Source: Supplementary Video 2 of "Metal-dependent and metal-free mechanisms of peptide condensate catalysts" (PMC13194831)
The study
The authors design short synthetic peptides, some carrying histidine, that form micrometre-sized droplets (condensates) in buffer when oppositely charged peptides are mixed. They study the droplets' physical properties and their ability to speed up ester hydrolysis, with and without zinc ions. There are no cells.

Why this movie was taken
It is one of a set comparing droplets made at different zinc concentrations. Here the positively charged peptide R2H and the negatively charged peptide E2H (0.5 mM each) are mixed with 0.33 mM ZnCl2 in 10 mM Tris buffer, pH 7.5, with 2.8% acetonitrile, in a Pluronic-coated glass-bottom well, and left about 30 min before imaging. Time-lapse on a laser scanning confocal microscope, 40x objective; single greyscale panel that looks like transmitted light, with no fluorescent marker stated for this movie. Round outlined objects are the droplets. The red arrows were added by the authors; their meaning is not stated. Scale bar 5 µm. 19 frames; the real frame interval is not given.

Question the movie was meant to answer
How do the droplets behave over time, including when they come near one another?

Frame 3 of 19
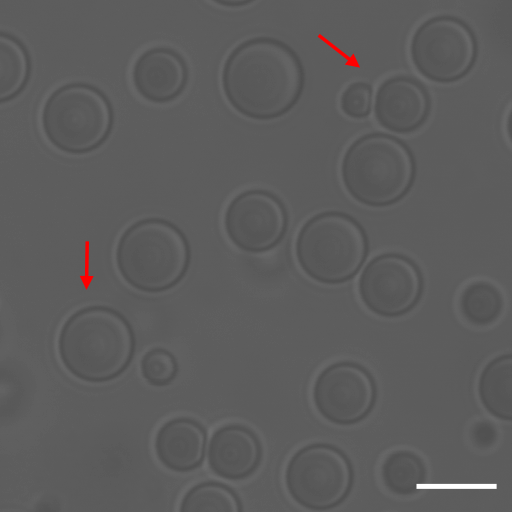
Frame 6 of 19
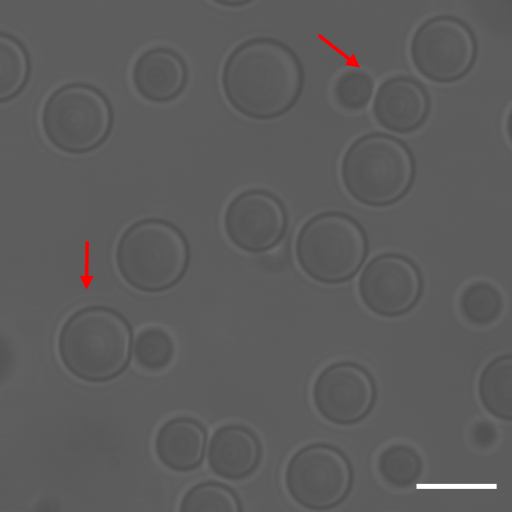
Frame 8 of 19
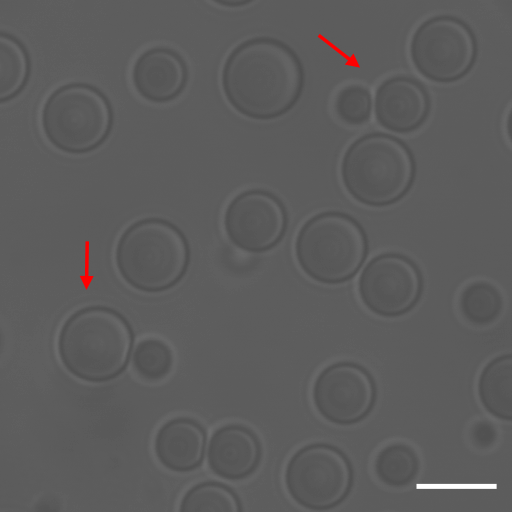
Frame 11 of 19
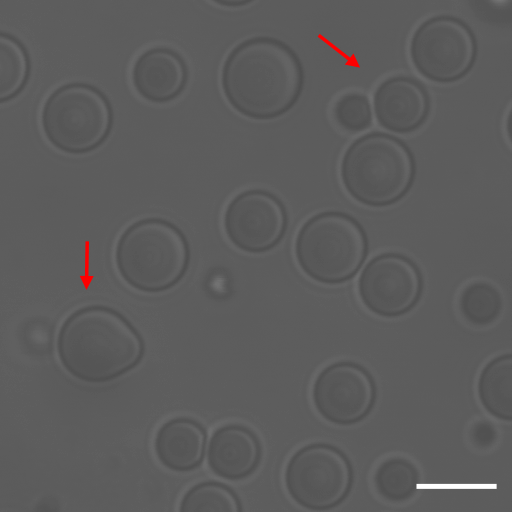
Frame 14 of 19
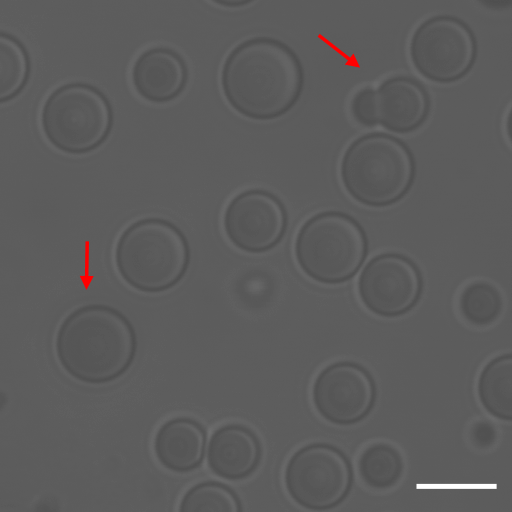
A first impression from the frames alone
Small droplets circle larger partners at a nearly fixed distance, like bound but unfused satellites, then jump inward. In the frames, read by eye from the contact sheets, the upper small droplet's centre stays about 2.7-3.1 µm from its partner's centre from frame 2 to frame 13, close to the sum of their radii. Over the same frames it slides nearly 2 µm around the partner. The lower small droplet also keeps an almost constant distance (about 3.6 µm) in frames 6-8 while moving along its partner's flank. Both then close by more than half a micrometre within one frame: frames 8-9 for the lower pair, frames 13-14 for the upper. A freely diffusing droplet taking steps of about 0.6 µm would be expected to wander off in some of those frames, as the lower one did earlier (frame 3). My inference is a weakly adhesive, laterally mobile state: attraction holds the droplet near while a short-range barrier (charge, or a thin buffer film) delays fusion, and crossing that barrier is abrupt. The earlier notes treated sliding only as evidence against sticking. Adhesion with a lubricated surface would fit both.

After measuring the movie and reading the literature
One small droplet clings, slides, then merges
In one of seven tracked droplet pairs, a small peptide droplet stayed against a larger fixed droplet for twelve frames and slid along its edge before merging, which hints at weak attraction before fusion but does not show what causes the delay.

What was not tested comes first. The frame interval is unstated, the experiment was done once, and no movie tests why fusion is delayed. Charge, thin-film and cross-link barriers are therefore only ideas.

The question was whether small droplets stay bound to larger ones and slide before merging. Of seven pairs tracked in four movies, five kept contact for ten or more frames, but only one, the upper arrowed pair, clearly slid round a fixed host.

In that pair the centres stayed 2.70-3.15 µm apart in frames 2-13 while the small droplet covered about 1.8 µm of arc. Steps were 0.43 µm rms along the rim and 0.21 µm across it. The difference is clear only in frames 8-13; earlier, the droplet was still coming into focus and radial steps reached 0.45 µm. From frame 9 it also moved into a cleft with a third droplet. The lower pair speaks against a general rule: it met its host at frame 2, stood off by up to 0.59 µm, and was in contact only in frames 7-8. The sudden inward jumps are fusion itself, with necks visible.

Chance was tested by simulation. Hard spheres stayed as close as the upper pair in 0-0.4% of runs, rising to 5.1% under the most favourable looser setting. Because authors picked this pair for fusing, attraction is more likely than not, about 55%, but not proved.

One satellite in Video 4, without zinc, stayed on a moving host with radial rms 0.13 µm and tangential 0.89 µm. Hard spheres almost never did so (0% within 3.45 µm, at most 0.5% within 4.0 µm), while a 5-6 kT, 50 nm well did in 34-67%. This shows holding, not sliding: rotation of the host alone should move a fixed satellite about 0.7 µm per frame (my estimate). The other long contacts, two in Video 1 and one in Video 4, were angle-locked and may be stuck to glass; Video 3 had short contact and slow fusion. Video 5 was viewed only.

The paper uses the movies to show coalescence. Figures 2, 4 and 5 do not plot contact, and the supplement text has no match. The nearest opened paper, PMC13001102, already reports coacervates touching without fusing. What remains new is one sliding case. Many pairs at a known interval would be needed to make it more.

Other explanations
1. Free diffusion with gravity and lubrication: about 15% for the upper pair (0-5.1% of runs, and it was a selected pair); under 5% for the Video 4 satellite; fully adequate for the lower pair in frames 2-6. 
2. Geometric trapping between two hosts: about 15% as main reason for the upper pair. For: gap to the third droplet closes from frame 9. Against: 1.0-1.7 µm open in frames 2-8, and the simulation included it. 
3. Rigid joint or glass pinning in place of sliding: outside the main pair this is at least as likely as mobile adhesion. Video 4 satellite: Brownian rotation of the host should carry a fixed satellite about 0.7 µm per frame (my inference from Stokes-Einstein ratios and the host's 0.89 µm steps), against 0.89 µm measured. Video 1 pairs: tangential rms 0.01 and 0.03 µm. Video 4 second pair: angle 33-36 degrees from frame 5 on. In the main movie the host shifts under 0.1 µm in total, so rotation of the host is unlikely there but not measured. 
4. Already joined by an unseen thin neck: cannot be excluded. The Video 1 top pair overlaps in projection by 0.36-0.46 µm throughout and may be partly joined or stacked. 
5. Focus artefact: explains apparent size changes and probably the flat contact line, which changes sides with focus; not the long contact. 
6. Flow: under 10%; neighbours are still.

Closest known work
Nearest opened: PMC13001102. PEG-polyoxometalate coacervates in concentrated CaCl2 touch with flattened faces, do not coalesce, and part again. Same: coacervate contact without fusion. Differs: those droplets are stable for years and are repelled apart; here contact is held and ends in fusion. What is left as new: one tracked case of a same-composition peptide droplet sliding round a fixed partner before fusing. 
PMC11053090 (opened): condensate surface charge; higher zeta potential could resist fusion. A candidate cause, not tested here. 
PMC11788481 (abstract only): simulated kinetic arrest before merger. 
PMC8514506 (abstract only): fusion speed after contact. 
Flocculation before coalescence is textbook emulsion science (established knowledge).

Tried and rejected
Lower pair frames 6-8 as independent proof: two steps only. Video 4 satellite as proof of sliding: withdrawn after the host-rotation estimate. Video 4 free droplet: only frames 1-9 fit well (steps 0.72-1.89 µm); later fits score near 1. Main lower-right mobile droplet: low-scoring fits, so it is not an encounter control. Video 4 frame 21 satellite fit (gap -1.14 µm): droplet overlies the host. Video 4 satellite gaps of -0.05 to -0.43 µm depend on focus, so contact there rests on constancy of distance, not on the gap value. Flat contact faces as real deformation: change sides with focus. Frame interval from export rates: not provable.

